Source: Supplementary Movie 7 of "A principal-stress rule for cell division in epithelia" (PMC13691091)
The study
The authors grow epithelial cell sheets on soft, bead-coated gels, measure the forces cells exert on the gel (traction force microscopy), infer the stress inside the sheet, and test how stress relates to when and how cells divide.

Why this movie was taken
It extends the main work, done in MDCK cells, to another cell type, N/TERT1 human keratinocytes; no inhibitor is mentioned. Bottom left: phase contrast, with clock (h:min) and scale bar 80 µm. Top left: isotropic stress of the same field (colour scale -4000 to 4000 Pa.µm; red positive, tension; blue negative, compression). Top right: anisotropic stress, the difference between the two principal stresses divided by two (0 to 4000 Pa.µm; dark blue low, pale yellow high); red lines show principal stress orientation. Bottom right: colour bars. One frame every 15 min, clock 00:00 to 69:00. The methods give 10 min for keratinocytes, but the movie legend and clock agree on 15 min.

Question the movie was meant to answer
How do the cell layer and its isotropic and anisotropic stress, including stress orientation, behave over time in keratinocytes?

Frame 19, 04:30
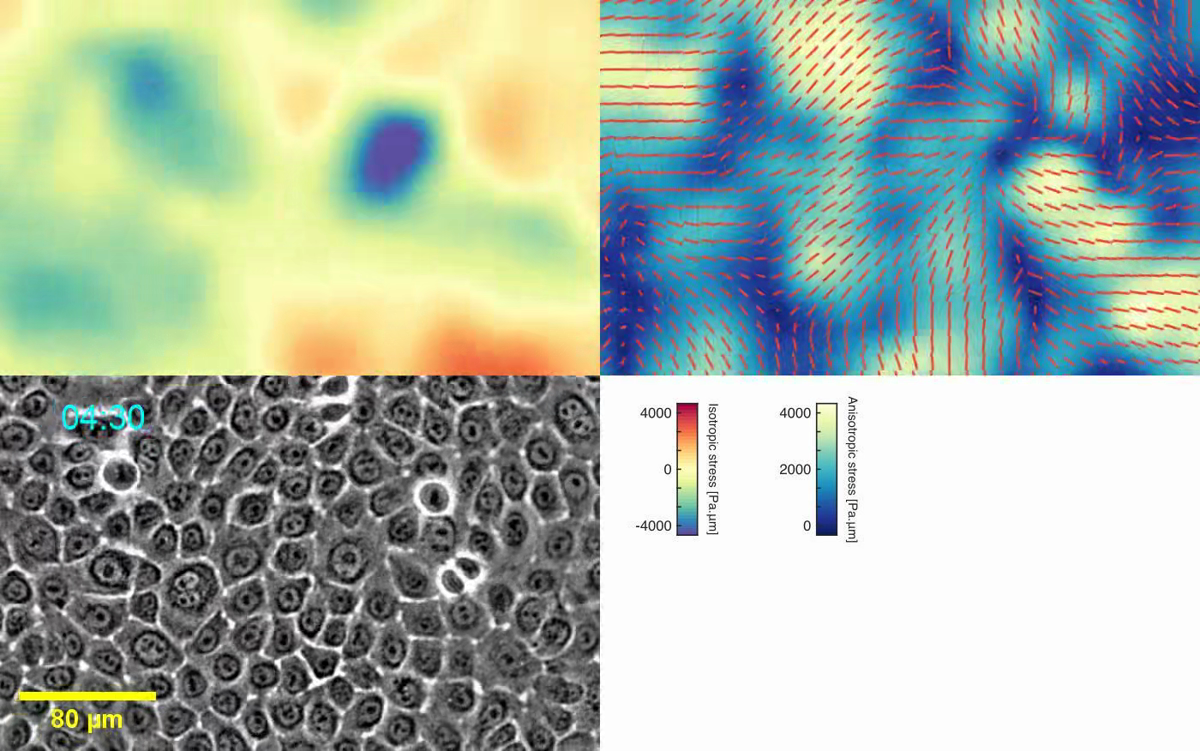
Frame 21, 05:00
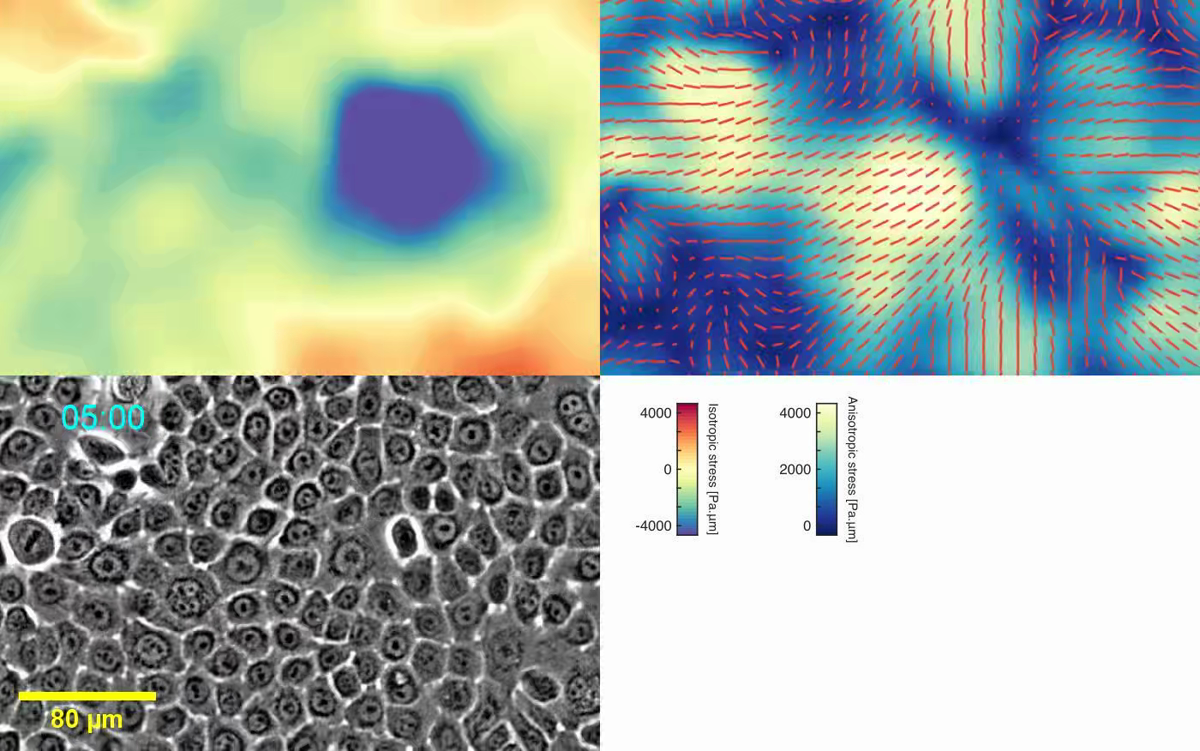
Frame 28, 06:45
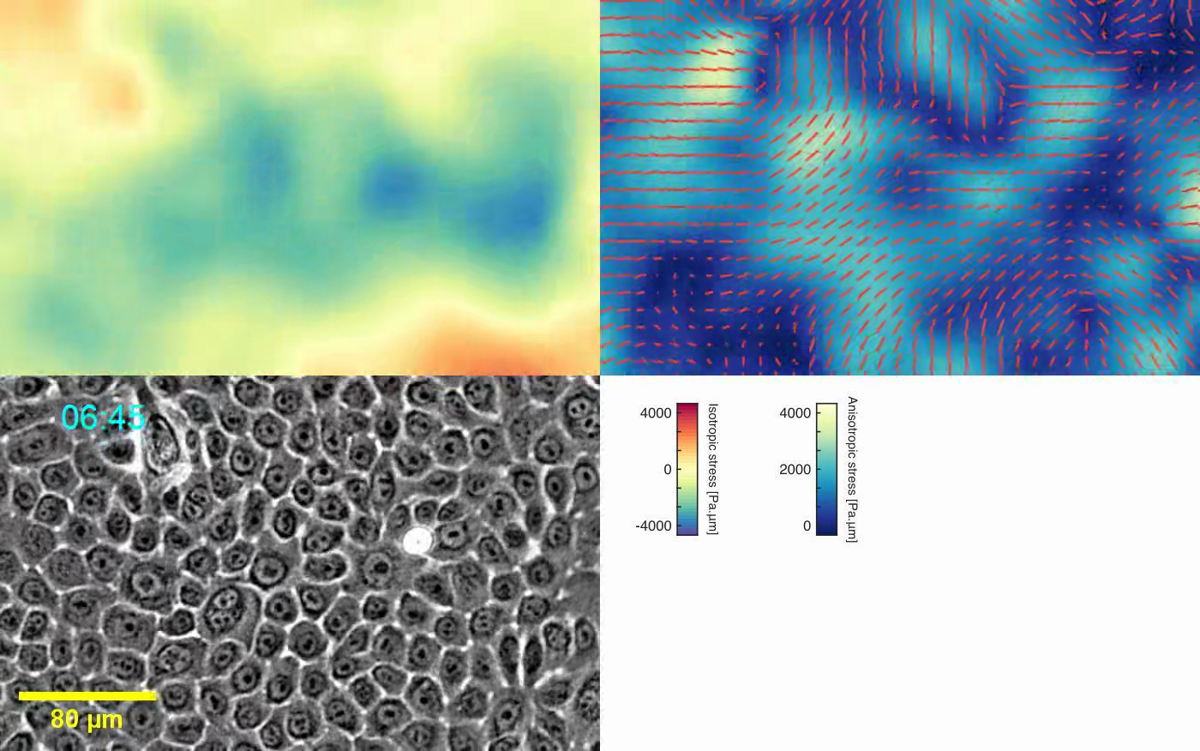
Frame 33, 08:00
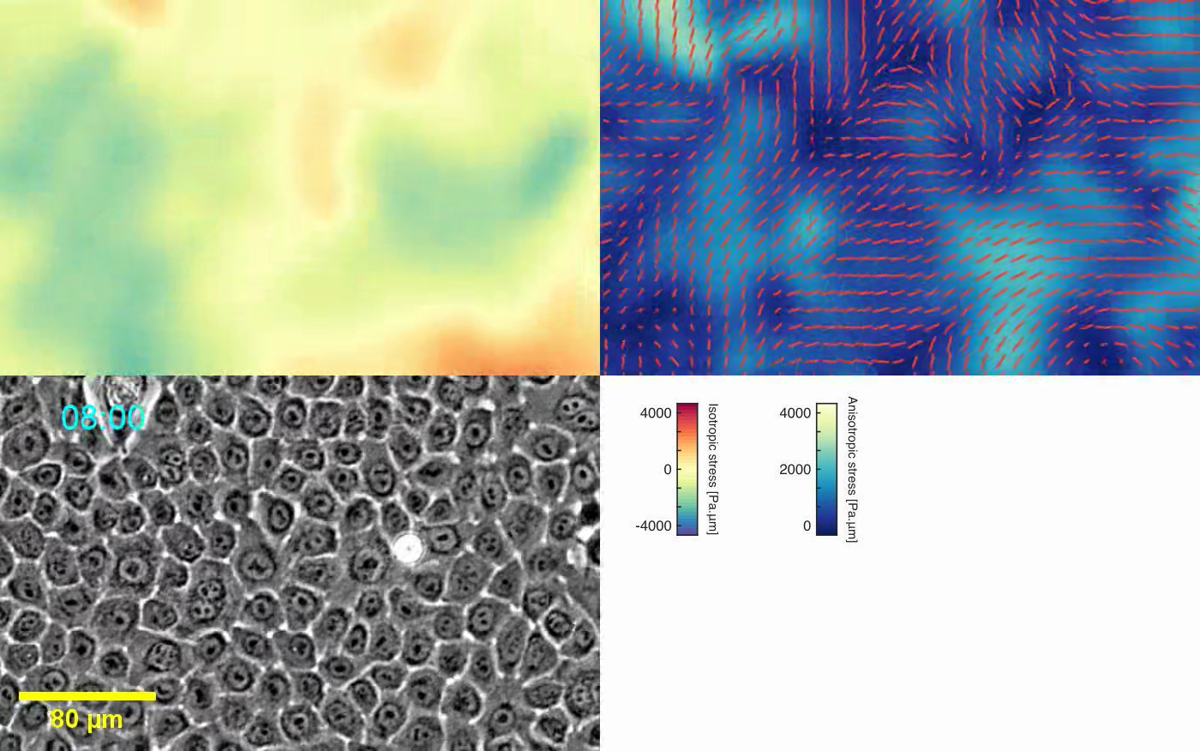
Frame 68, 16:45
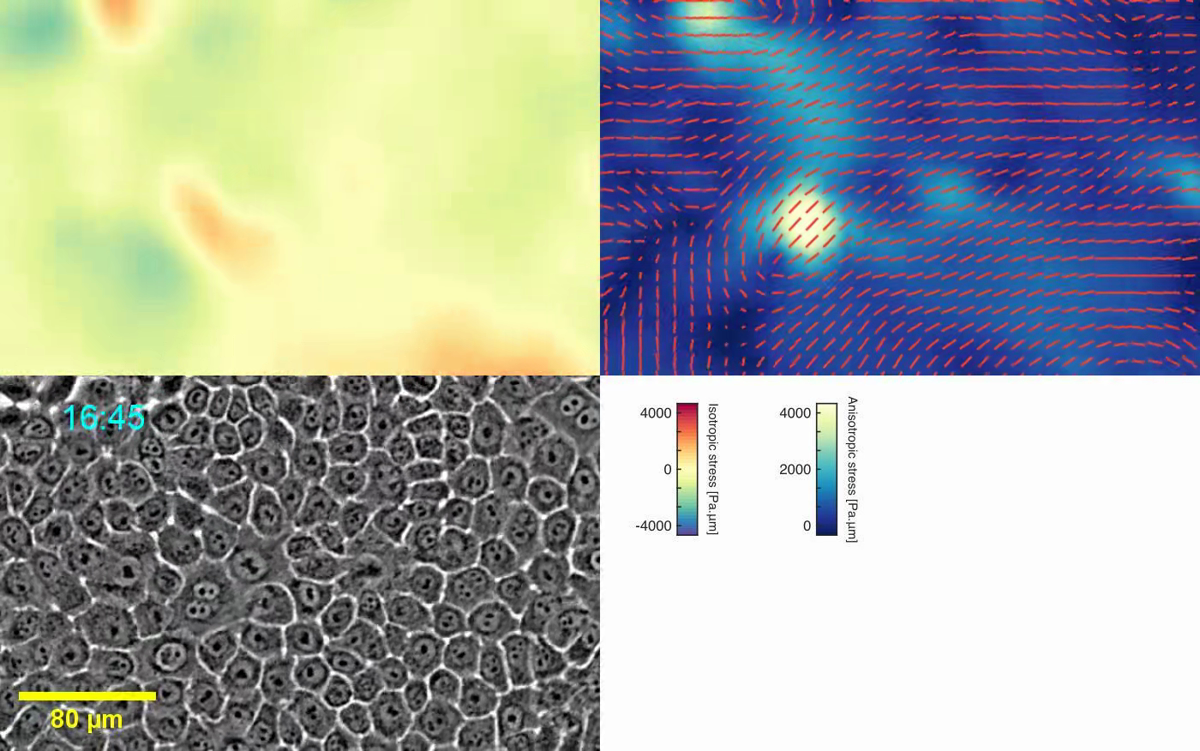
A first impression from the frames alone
A keratinocyte is squeezed into a sphere, stays rounded for hours, then returns flat to the sheet beside or out of a neighbour that soon divides. Compression beyond -4000 Pa.µm appears at 04:30 and widens by 05:00. Only then does a cell near its centre contract, becoming a bright sphere still present at 05:45-11:45. By 13:45-15:45 no sphere remains, and a flat nucleated cell lies there. The neighbour whose rim had curved round it divides at about 17:15-17:30. Crowding-driven live extrusion is normally described as a one-way exit. A squeezed cell that gives up its place and regains it would act as a reversible reserve. Entosis followed by escape, or simple rounding and reattachment, would look similar in phase contrast. The order (squeeze, sphere, release, respreading) is seen; mechanism and causality are inference.

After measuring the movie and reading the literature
A rounded skin cell rejoins its cell sheet
In one movie of a human skin cell sheet, one cell beside two dividing neighbours balled up, stayed mostly a bright sphere for about seven hours while passing over or into an adjoining cell, and then flattened back into the sheet; what caused this is not known.

What cannot be tested comes first. There is one event in one N/TERT1 movie, without z-stacks, labels or perturbation; position in depth, cell-cycle state and cause stay open.

The event itself is seen. A flat keratinocyte contracts at 04:45, is a bright sphere about 17 µm wide from 05:15 to 10:15, and has a second bright phase ending at 12:00. Its centre moves under 10 px per frame through f44. At f46-50 the segmentation breaks and continuity rests on eye. A nucleus becomes visible in the same object, and from 15:00 a flat cell with two nucleoli lies beside the neighbour. I follow it to 26:45. Death and replacement is unlikely, not excluded. Of 21 bright-round tracks, 19 belong to other objects and span 1-3 frames.

From 09:15 the sphere overlaps the neighbour, and at about 10:30-14:00 one outline holds both nuclei. This could be a temporary cell-in-cell state or a cell lying on top. The neighbour's dark rim predates contact and proves nothing. The neighbour later divides into two at 17:15-17:30. Mitotic arrest with slippage of the sphere remains possible, since its first frames resemble mitotic entry.

The causal reading is weaker. Stress at the cell falls from +662 at 04:15 to -4612 at 04:30, one frame before contraction, but two flanking cells had already rounded to divide. The paper's Fig. S13a shows isotropic stress falling around N/TERT1 divisions, by an average more than ten times smaller. Counts cut both ways: only 1 of 9 saturated patches gave a lasting sphere, which speaks against compression as sufficient; and only 2 of 13 other early bright-round tracks began under strong compression, which speaks against single rounded cells explaining so large a patch. Saturation ended near 06:15, hours before respreading, so release as a trigger is not shown.

The text searched does not mention the event. I did not view Fig. S3f-h, which concerns division orientation. In MDCK Movie 2, 0 of 3 inspected spheres returned, but their origin is unknown and they are not matched controls.

The nearest paper opened is PMC7563411: entotic cells can escape alive, and adherent HaCaT keratinocytes rarely form entotic pairs. PMC4696517 shows mitotic cells escaping and returning; PMC8496789 (abstract only) reports rounded epidermal cells reintegrating. What is left as new is one keratinocyte example with a local stress record. Z-stacks with membrane and DNA labels, and counts in the authors' other N/TERT1 movies (seven in their statistics), would decide.

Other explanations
1. Mitotic entry, arrest and slippage (about 18%). For: look of f20-21. Against: no division, single nucleus with two nucleoli afterwards. Not excluded without a DNA label.
2. Entosis with escape: a version of the best explanation, about half of it. For: overlap, shared outline f43-57. Against: no clear vacuole, dark rim pre-existed, no z data.
3. Sphere lost and replaced by another cell (about 7%). Against: small steps f22-44, nucleus appearing in the same object, no debris. For: larger steps at f46-50.
4. Drift or focus artefact (about 3%). Against: shift at most 4 px, neighbours sharp. The focus measure rose slowly from 133 to about 168 over f38-59 with no jump at the bright-dark changes.
5. Compression as cause of the rounding, or compression as companion of the neighbours' divisions: one event cannot separate them; I lean to the latter for its onset (55%). For: timing, and Fig. S13a. Against: of 13 other bright-round tracks starting in f1-28, only 2 began at -3600 Pa.µm or below, and some lay near zero or in tension, so single round cells usually do not bring such compression.

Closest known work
Nearest opened: PMC7563411, a review stating that entotic inner cells can escape alive and that adherent non-cancerous HaCaT keratinocytes show rare entosis (under 0.05%). Same if this is cell-in-cell. Left as new: one N/TERT1 example with a continuous local stress record.
PMC4696517 (opened): confined mitotic MDCK cells escape and their daughters return. Differs: mitotic, micropillars.
PMC5505699 (opened): mitosis-driven entosis in adherent cells; the dividing cell enters and mostly dies. Here the neighbours divided visibly and the cell persisted.
PMC8885815 (opened): reversible entrapment within hours between two cell types.
PMC8496789 (abstract only): rounded epidermal cells of zebrafish myosinVb mutants reintegrate; perhaps the closest of all, but unread.
PMC12571905 (abstract only): crowded live cells extrude and then die.

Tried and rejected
Swap of the sphere (centroid steps, a check: against for f22-44, open by measurement at f46-50). Drift and focus (no jump). Commonness of spheres. Compression elsewhere (1 of 9 patches gave a lasting sphere; some, such as f14-17, f22 and f27, lie near rounded or dividing cells; f1-5, f4, f6-8 and f59 have no clear match). Round cells and compression (2 of 13 strongly compressed at onset). Crescent nucleus as proof of engulfment rejected, since the rim predates contact. Anisotropic stress at the cell was not measured. Movie 6: detector not competent, no negative claimed.

